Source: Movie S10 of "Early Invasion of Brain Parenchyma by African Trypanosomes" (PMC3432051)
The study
The authors infect C57Bl/6 mice with bloodstream forms of African trypanosomes, open a small cranial window over the parietal cortex, and use intravital confocal microscopy in anaesthetised mice to examine the parasites and the small blood vessels at different times after infection.

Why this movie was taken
It tests a human cerebrospinal fluid isolate, Trypanosoma brucei rhodesiense IL 1852, at an early time: 5 h after intravenous inoculation of 10^6 parasites. The parasites express tdTomato (red). The vessel lumen is filled with Alexa 647-conjugated albumin, shown in green; blood cells exclude this dye and appear dark, and dye outside the lumen would indicate leakage. Nuclei are stained with Hoechst (blue). The large vessel is a postcapillary venule. Single panel, 50 frames; the printed clock runs from 0.00 to 79.87 s, about 1.6 s per frame. Scale bar 20 µm (from the matching figure).

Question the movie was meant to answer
At 5 h after infection, where are trypanosomes relative to the vessel, do they move, and what is the state of the vessel, its contents and the surrounding tissue?

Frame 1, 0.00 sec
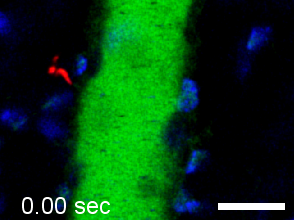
A postcapillary venule crosses the mouse cortex, carrying plasma marked by labelled albumin. Its wall is an endothelium sealed by tight junctions, backed by basement membrane and pericytes, with the glial limiting membrane beyond. In this barrier, plasma protein normally stays inside, and leukocytes that enter the brain typically cross at venules like this. Bloodstream trypanosomes swim with a flagellum attached along the body. The experiment asks whether a human CSF isolate can already be outside the lumen 5 h after intravenous injection, and whether it is alive and moving there.

One tdTomato-expressing trypanosome already lies outside the lumen, its body about 5–13 µm from the albumin edge and beside a nucleus close to the wall; none shows inside the lumen. Its bent, interrupted outline probably reflects a body curving through the optical plane or moving during the scan; one frame cannot prove motility, nor separate the perivascular space from parenchyma. The lumen, about 25 µm wide, is open, and its short dark streaks fit blood cells passing quickly during scanning; some dashes carry Hoechst signal. A rounded, dye-excluding body with faint Hoechst signal indents one side, perhaps an adherent leukocyte or a bulging wall cell. Albumin falls off steeply at the wall to a dim fringe a few micrometres wide, which ends near the parasite's closest point. The fringe may be the vessel's curved flank out of focus, or a little albumin in a perivascular space. There is no bright pool around the parasite, so no gross leakage.

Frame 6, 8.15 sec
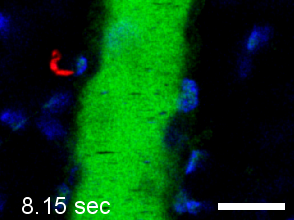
The extravascular trypanosome is alive: it flexes throughout these 8 s but makes almost no headway. Its body changes from a wavy line into a hook, with a different bend in each 1.6 s scan, while the neighbouring nuclei hold still, so the parasite itself is generating the movement rather than the tissue pulsing. The detached pieces seen at the start rejoin the body, which supports one cell bending through the optical plane. Flagellar beating, driven by dynein, probably powers this; a T. brucei cell filmed in mouse blood beat about 18 times per second and swam at about 24 µm/s (PMC4752354), so these scans catch only scattered postures, and this cell is travelling far less than it could. Both ends swing by several micrometres, the vessel-side end toward the nucleus beside the wall, while mid-body moves least. The cell may be held there, or simply confined by surrounding matrix and cells.

Blood is still flowing, since the dark streaks differ in every scan. The rounded, dye-excluding body stays fixed against that flow, so it is adherent or part of the wall. Albumin shows no leak developing.

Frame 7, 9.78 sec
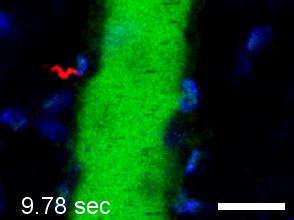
The trypanosome has unfolded from a hook into a travelling-wave-like posture within one 1.6 s scan, but it still has not left its place beside the wall. Its body now lies roughly across the vessel's axis, with two or three tight bends over about 12 µm, as expected if flagellar bending is deforming the whole cell through the attached flagellum. A single scan cannot show which way the wave runs.

The far arm of the hook has swung down several micrometres, and the vessel-side end has reached about 2 µm further, to the lower edge of the perivascular nucleus, where the two overlap in projection; contact is possible but unproven. With both ends mobile, any anchoring is more likely near mid-body, or there is simply confinement. The faint, thin far end may be the flagellar tip or a segment leaving focus.

The venule keeps flowing, with no new albumin outside it.

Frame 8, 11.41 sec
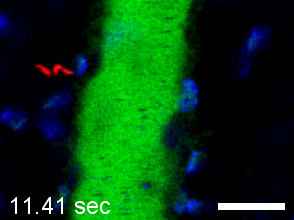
The trypanosome has drawn back from the perivascular nucleus by about 2 µm while its far end now reaches a similar distance deeper into the tissue, so the whole cell has shifted slightly away from the venule. This is too small, from one scan to the next, to call directed migration; a back-and-forth slide driven by flagellar beating would look the same. The overlap with the nucleus is gone, so any contact there was brief and that end is not firmly attached.

The far segment, faint before, is now as bright and thick as the rest, so much of its earlier faintness was probably loss of focus rather than a thin flagellar tip. A new gap near mid-body probably marks a bend leaving the optical plane, as expected of a three-dimensional wave.

Blood cells still streak through the lumen, the bulging body holds its place at the wall, and albumin remains confined.

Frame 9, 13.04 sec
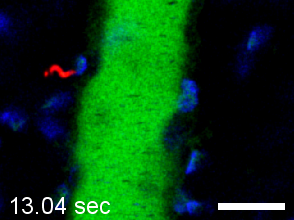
The trypanosome has slid back toward the venule, reversing the small retreat of the previous scan, so the cell is shuttling in place rather than migrating into the tissue. Its vessel-side end returns about 1 µm and again meets the lower edge of the perivascular nucleus. This repeated return suggests a cell or matrix barrier there, or a loose tether, though overlap in projection cannot show contact.

The far end draws in further, by 2–3 µm, so the body also looks shorter. Stronger bending or tilting out of the optical plane probably explains this, since the far tip now appears as a separate spot beyond a gap. The gap lies nearer that end than before, consistent with bends being remade along the body. At one scan per 1.6 s, many beats go unseen, so wave direction remains unknown.

Blood-cell streaks have changed again, so flow continues, and the wall body and the albumin boundary are unchanged.

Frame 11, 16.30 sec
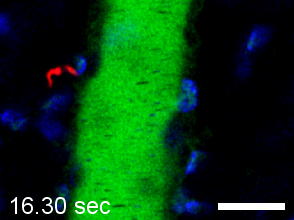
The trypanosome keeps its vessel-side end at the lower edge of the perivascular nucleus while the rest of the body swings, so it behaves more like a loosely tethered cell than a migrating one. That end stays within about 1 µm of its earlier position. The near half first keeps almost the same wave while the faint far tip reaches about 2 µm deeper; then, within one scan, the mid-body trough becomes an arch and the far end hooks down by about 4 µm. The similar postures could mean a brief pause in beating or two scans catching the same phase of a faster beat.

Because mid-body has now moved clearly, my suggestion of anchoring there looks weak; the vessel-side end is a better candidate, although its earlier withdrawal argues against firm attachment.

Blood-cell streaks in the lumen change again and are about as frequent as before, so flow continues without sign of slowing. The wall body stays put, and albumin remains confined while the parasite moves outside.

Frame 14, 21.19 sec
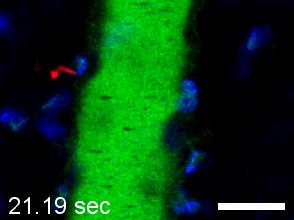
The trypanosome keeps beating in place, but its far end now sweeps more widely than the rest of the cell. The downward hook is gone in the next scan; the far arm then draws up close to the body, and thereafter extends about 5 µm beyond a bright bead as a thin, faint, upturned end. That thin shape revives the possibility of a narrow, flagellum-led anterior end pointing away from the venule, although partial focus could also thin it. The bead probably marks a body segment bent along the optical axis, or the thicker cell body.

The bead stays within about 1 µm for three scans, while the vessel-side end fades and then reappears at the perivascular nucleus. This weakens my preference for a tether at that end: a mid-body pivot or general confinement fits equally well.

Blood-cell streaks keep changing, so flow continues; the wall body stays fixed and albumin remains confined.

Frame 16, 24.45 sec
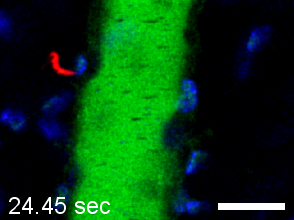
The trypanosome keeps remaking its bends beside the wall without travelling. First its far end draws in from a distant faint tip to a thin, curled arm continuous with the bead, while its vessel-side end pushes about 2 µm further, over the lower margin of the perivascular nucleus. One scan later that end has withdrawn and the body is an open L, its far half standing along the venule's axis for about 5 µm.

The bead vanishes as this arm straightens, so it was more likely a bend stacked along the optical axis than a fixed thick part of the cell. The curled arm was sharply seen yet thin, which favours a tapered, flagellum-led anterior end pointing away from the vessel. This remains provisional, since the next far arm is thick and only a faint wisp lies beside it. The nucleus-side end slides in and out, so loose confinement now fits better than a fixed tether or a rigid barrier there.

Changing blood-cell streaks show continued flow; the wall body and albumin boundary hold.

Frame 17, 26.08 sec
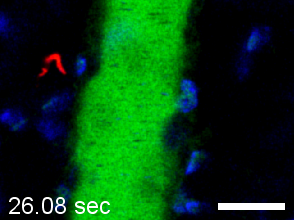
The trypanosome has pulled its vessel-side end clear of the perivascular nucleus by folding into an arch, not by swimming away. A gap of about 3 µm now separates them, further evidence against a fixed tether there. The former L-shaped corner has opened out, and the near arm now runs steeply down from the crest, which lies within about 1 µm of the L's upper end. Redistributed bending, probably driven by the flagellum, therefore explains the withdrawal without much net travel.

The far end reappears as a bright, kinked segment beyond a dim stretch, close to where only a faint wisp lay before. That wisp was therefore probably part of this cell out of focus, and the earlier "L" showed only part of the body. The far segment's slimness is compatible with a tapered anterior end, but does not settle polarity.

Blood-cell streaks have changed again, while the wall body holds and albumin remains confined.

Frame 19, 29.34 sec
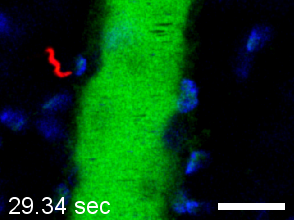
The trypanosome swings back to the perivascular nucleus and unfolds into nearly the same L-shape it held about 5 s ago, so it is cycling through postures within one small space. Its vessel-side end first advances 2–3 µm on a straight near arm, to the nucleus's lower edge, while the far half curls into a tight hook with a faint tail. In the next scan that hook opens into an upright, shallowly waved arm about 8 µm long, and the near end retreats by about 1 µm. The stopping point recurs near the nucleus, but the body overlapped that margin earlier, so a soft obstacle or loose confinement fits better than a firm tether.

The body is now evenly bright and continuous, so most of it probably lies in focus. Its similar thickness along the upright arm leaves polarity unresolved.

Changing blood-cell streaks show continued flow. A dim albumin-channel patch outside the rounded wall body is the same in all three scans, so it gives no sign of a growing leak.

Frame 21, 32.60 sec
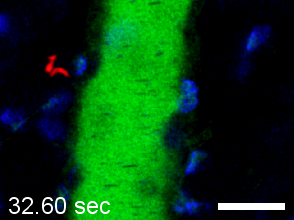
The trypanosome extends deeper into the tissue and then recoils, another full shuttle without lasting migration. In the first scan it unfolds into a stepped wave: its vessel-side end withdraws almost 3 µm from the perivascular nucleus as the far end reaches about 5 µm further away. One scan later both ends reverse. The near end arches back to within 2–3 µm of the nucleus, and the far half folds into a compact upright arm. The first shift could include brief sliding, but the reversal suggests that flagellar bending mostly redistributes the body within a confined space.

The far end looks slender when extended, which mildly supports a tapered anterior end there. Its wedge-shaped tip after recoil is probably a tight fold, so polarity stays open.

Blood-cell streaks keep changing and albumin stays confined. On the parasite's side, well along the wall, a small dye-poor notch with a crescent of Hoechst signal holds its size, as expected of a resident wall or perivascular cell rather than one pushing inward.

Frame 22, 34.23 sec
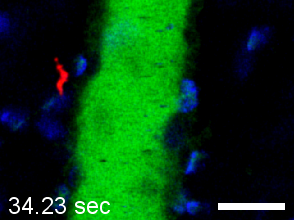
The trypanosome has turned from lying mostly across the venule to lying along it, its clearest reorientation so far, while staying in the same pocket outside the wall. The simplest reading is that the vessel-side arm swung away from the perivascular nucleus by about 6 µm, while the upright arm's tip moved only about 1 µm. The body is now a shallow wave about 11 µm long, and its lower end meets the margin of a second, dimmer nucleus in projection. Flagellar bending probably levered the cell round, although many beats pass unseen and the ends could have been exchanged. The pocket therefore lets the cell turn freely, which fits loose confinement, perhaps in a perivascular space running along the vessel, and argues further against a tether at the vessel-side end.

The upper end is thin and beaded, but the lower end tapers too, so polarity stays open. Blood-cell streaks have changed again, the notch on the parasite's side is unchanged, and albumin remains confined.

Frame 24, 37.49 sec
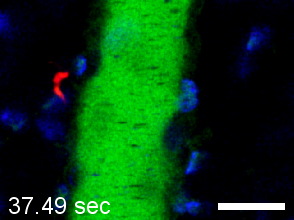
The trypanosome holds its new orientation along the venule and keeps bending there, so the turn was more than a one-scan posture, though still not travel. Its shallow wave first sharpens into a zigzag with both ends within about 1 µm of their former places. By the next scan the visible body is a C, and its lower end has slid about 2 µm further across the dimmer nucleus in projection. That overlap argues against a firm stop there, although the two may lie at different depths.

The upper arm thins, then shows only as a faint wisp near its former tip, probably having left focus while the thicker body stayed in view. This renewed slenderness modestly favours a flagellum-led anterior end there, but the lower end also tapers, so polarity remains unproven.

More dark streaks cross the lumen in the last scan, which shows that flow continues but not that it has changed speed. The rounded wall body holds, the dye-free notch on the parasite's side has not grown, and albumin stays confined.

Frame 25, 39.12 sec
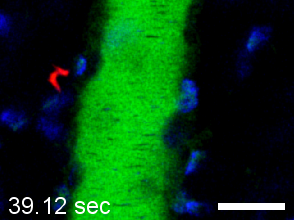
The trypanosome draws back from the dimmer nucleus while keeping its vessel-facing arm in place, so the cell is compacting rather than advancing along the venule. Its lower end retreats 3–4 µm, which makes the earlier overlap brief, and the C sharpens into a chevron whose bend bulges about 2 µm away from the vessel. The vessel-facing arm stays within about 1 µm, still roughly 2 µm short of the perivascular nucleus. Tighter flagellar bending within the same pocket would explain this without net swimming.

A thin spur now joins the top of the body near the previous wisp, supporting the idea that the wisp was part of this cell. The outline therefore shows three points; the blunt vessel-facing one is probably a fold, with the spur as a slender end. Movement during the scan, or an overlapping second or dividing parasite, could also produce this shape.

Blood-cell streaks have changed again, the wall body holds, and albumin remains confined.

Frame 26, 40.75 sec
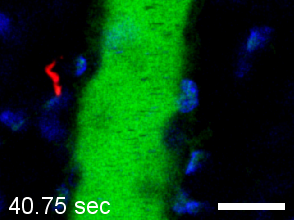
The trypanosome unfolds from the compact chevron back into a stepped wave along the venule, so the compaction was another passing posture of a cell beating within its pocket. The vessel-facing arm has gone, leaving the nearest part of the body about 3 µm from where that arm's tip lay. The outward bend now sits about 3 µm higher, and the lower end has slipped back about 1 µm to the margin of the dimmer nucleus in projection.

The three-pointed outline has resolved into one body with two ends, which supports a folded single cell over a second or dividing parasite. The upper arm narrows and ends, beyond a gap, in a faint spot that is probably its tip re-entering focus. The lower end is now blunt and thick, modestly strengthening the case for a flagellum-led anterior end at the top, though its earlier taper keeps polarity provisional.

Blood-cell streaks have changed again, the wall body holds, and albumin remains confined.

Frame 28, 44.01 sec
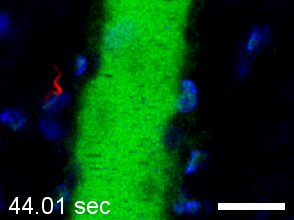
The trypanosome keeps beating along the venule, its top end now showing as a thin whip continuous with a thicker body, and then begins to leave the focal plane. First the body curls into a C while this whip swings about 5–6 µm, from pointing toward the vessel to pointing away. One scan later the whip has come partway back, and the cell is a sinuous wave about 15 µm long with little net travel, but its tdTomato signal in the plane has dropped by about half.

A fainter segment now continues past the lower bend, hooking away from the vessel along the dimmer nucleus's margin in projection. That bend has stayed within about 1 µm, so the blunt lower "end" I used as evidence of polarity was probably a fold hiding an out-of-focus segment. The whip still favours a flagellum-led anterior end at the top, but the whole body looks slimmer as it dims, so apparent width is a weak guide.

Blood-cell streaks differ in each scan, showing continued flow; the wall body holds and albumin stays confined.

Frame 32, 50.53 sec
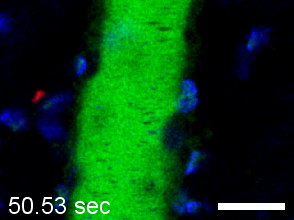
The trypanosome folds away from the space it has been using beside the venule and, within one scan, mostly leaves the focal plane. It first keeps its wavy posture along the vessel, with the thin whip still at the top. By 47.27 s that upper body is gone, and only about a sixth of its usual tdTomato signal remains: a short, thick segment at the outer margin of the dimmer nucleus and a faint, thin arm toward the vessel. The visible part has jumped about 4–5 µm outward and as far along the vessel. The thin part next appears about 7 µm lower, crossing that nucleus in projection, and then vanishes, leaving a bright, compact body about 4 µm long, centred some 13 µm from the lumen.

Flagellar beating probably folded the cell and slid or tilted it along the optical axis. Because most of it is out of plane, the jump may partly be a different slice of the same cell, and it could still shuttle back. If the thin arm is the anterior end, it is not leading this shift; reversal or turning is possible.

Changing blood-cell streaks show continued flow, the wall body holds, and albumin stays confined.

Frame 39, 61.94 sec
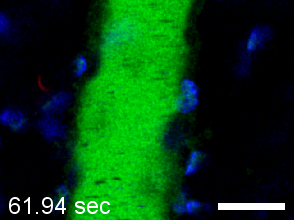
The trypanosome stops its outward shift and shuttles back along the venule while most of it stays out of the focal plane. Its compact body first stays within about 2 µm of where it had folded, while a faint arm crosses the dimmer nucleus and, one scan later, a separate spot appears about 4 µm farther from the vessel. The body then opens into a bright arch and next shows as two pieces, one of them over that nucleus. One scan later two faint pieces lie beyond the nucleus, up to 5 µm back along the vessel. The cell then almost vanishes and returns as a thin arc about 5 µm long. That arc still lies about 13 µm from the lumen, so the return runs along the vessel rather than toward it.

The neighbouring nuclei hold their place and focus, so the parasite probably tilted or swam in depth rather than the tissue moving. Fading that reverses within one scan also argues against death or bleaching. The cell still seems to be shuttling, in three dimensions. The arc could be the flagellum-led end or the edge of a defocused body, so polarity stays open.

Changing blood-cell streaks show continued flow; the wall body holds and albumin stays confined.

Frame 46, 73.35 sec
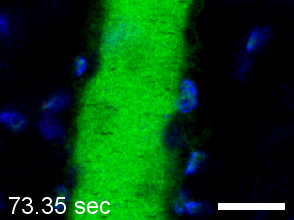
The trypanosome keeps moving in depth beside the venule, so each scan now catches only a slice of it. The thin arc becomes a faint wave reaching the dimmer nucleus, then a brighter segment along the outer margins of that nucleus and the one below it in projection. One scan later two slices show at once, about 13 µm apart with faint traces between them, as if the cell had stretched past the dimmer nucleus. It then appears as a compact spot about 2 µm across, just beyond that nucleus on the side farther from the lumen, before shrinking to wisps and, now, to barely a trace over the nuclei. The spot is probably the body seen nearly end-on, as expected if flagellar beating tips the cell along the optical axis. Since the nuclei stay in focus and the signal brightened midway, bleaching or death is unlikely. Polarity and any lasting migration remain unresolved.

Changing blood-cell streaks show continued flow. Hoechst-bearing dashes still pass among them, as they have throughout; some may be nucleated cells, but they seem too many to be leukocytes alone. The wall body holds and albumin stays confined.

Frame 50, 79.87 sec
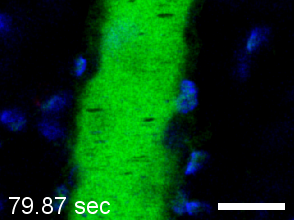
The trypanosome is still alive outside the vessel, although its body stays mostly out of the focal plane. From barely a trace, it returns as a thin, faint segment above the outer end of the dimmer nucleus and then as a weak arc. It next becomes a compact spot about 2 µm wide just beyond that nucleus, which fades within one scan without moving sideways. The steady nuclei again favour flagellar beating tipping the cell in depth over bleaching or death.

The visible part ends roughly 13 µm from the lumen, farther out than the body's centre at the start, but a slice of a tilting cell cannot prove net migration. Perivascular space versus parenchyma also remains unresolved.

Blood cells keep passing, some streaks with Hoechst signal, and the wall body holds. No tdTomato streak appears in the lumen, so parasites in the blood are scarce here. Albumin shows no growing leak, so the parasite moves outside a perfused venule without gross barrier breakdown. Its crossing came before the movie, so the route remains unknown.

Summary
A cortical postcapillary venule normally keeps plasma protein behind a tight-junctioned endothelium, and here it carries flowing, albumin-marked plasma past a living *T. b. rhodesiense* outside its lumen. The parasite is already there at 0.00 s, so its crossing was not filmed. Until about 33 s it bends, hooks and unfolds mostly across the vessel's axis, with one end repeatedly nearing the perivascular nucleus and withdrawing. At 34.23 s it turns to lie along the venule, and between 40.75 and 44.01 s a thin whip, probably the flagellum-led anterior end, shows at its upper end. Flagellar beating probably drives these shapes, but scans 1.6 s apart cannot resolve the beat. By 44.01 s about half its signal has left the plane, and between 45.64 and 47.27 s it folds, shifts outward and keeps only about a sixth. Slices then reappear, shuttling along the venule without clearly nearing the lumen, until a faint trace remains at 79.87 s. Steady nuclei and returning signal favour movement in depth over death. Blood cells keep passing, and albumin shows no growing leak.

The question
The movie answers this partly. Position is clear for one parasite: at 0.00, 16.30, 32.60 and 40.75 s it lies outside the albumin-filled lumen, its body centred roughly 8–13 µm from the edge for the first 46 s. No tdTomato signal appears inside the lumen in any scan, so parasites in the blood are scarce here. No marker separates perivascular space, parenchyma or meningeal layers. Motility is clear, because its shape changes between scans while nuclei hold still; lasting migration is unproven, since the outer trace at 79.87 s is only a slice. The venule is open and perfused, with changing blood-cell streaks from 0.00 to 79.87 s and no trend in their number. Albumin shows no gross or growing leak, though a dim, steady fringe along the wall means that small or earlier leakage cannot be excluded. Surrounding nuclei stay in place without visible disruption. One field cannot show how common this is or the crossing route. A thinned-skull study could not confirm early invasion of the superficial parenchyma, except once when the skull was accidentally penetrated (PMC4400075), so an effect of opening the skull also needs excluding.

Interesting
1. The parasite stays local for about 45 s yet turns freely (32.60 to 34.23 s), although a *T. brucei* cell filmed in blood swam at about 24 µm/s and reversed with base-to-tip beats (PMC4752354). This could mean a loose perivascular pocket, or repeated reversals. The local shuttling is fairly certain, its cause is not. Fast volumetric imaging with basement-membrane and astrocyte-endfoot labels would test it.

2. A rounded, dye-excluding body with faint Hoechst signal indents the lumen and holds against flow throughout. It could be an adherent leukocyte, perhaps an early response to infection, or a bulging endothelial cell or pericyte. Its persistence is certain, its identity is not. CD45, endothelial and pericyte reporters, with uninfected controls, would distinguish them.

3. Dim albumin-channel signal persists outside the bright lumen: a patch beyond that body and a fringe a few micrometres wide along both walls (0.00, 32.60 and 79.87 s). It could be an old, small leak into the perivascular space, albumin taken up by a perivascular macrophage, or out-of-focus vessel or background signal. Confidence in any one is low. Pre-injection imaging, z-stacks, a second tracer and CD206 labelling would help.

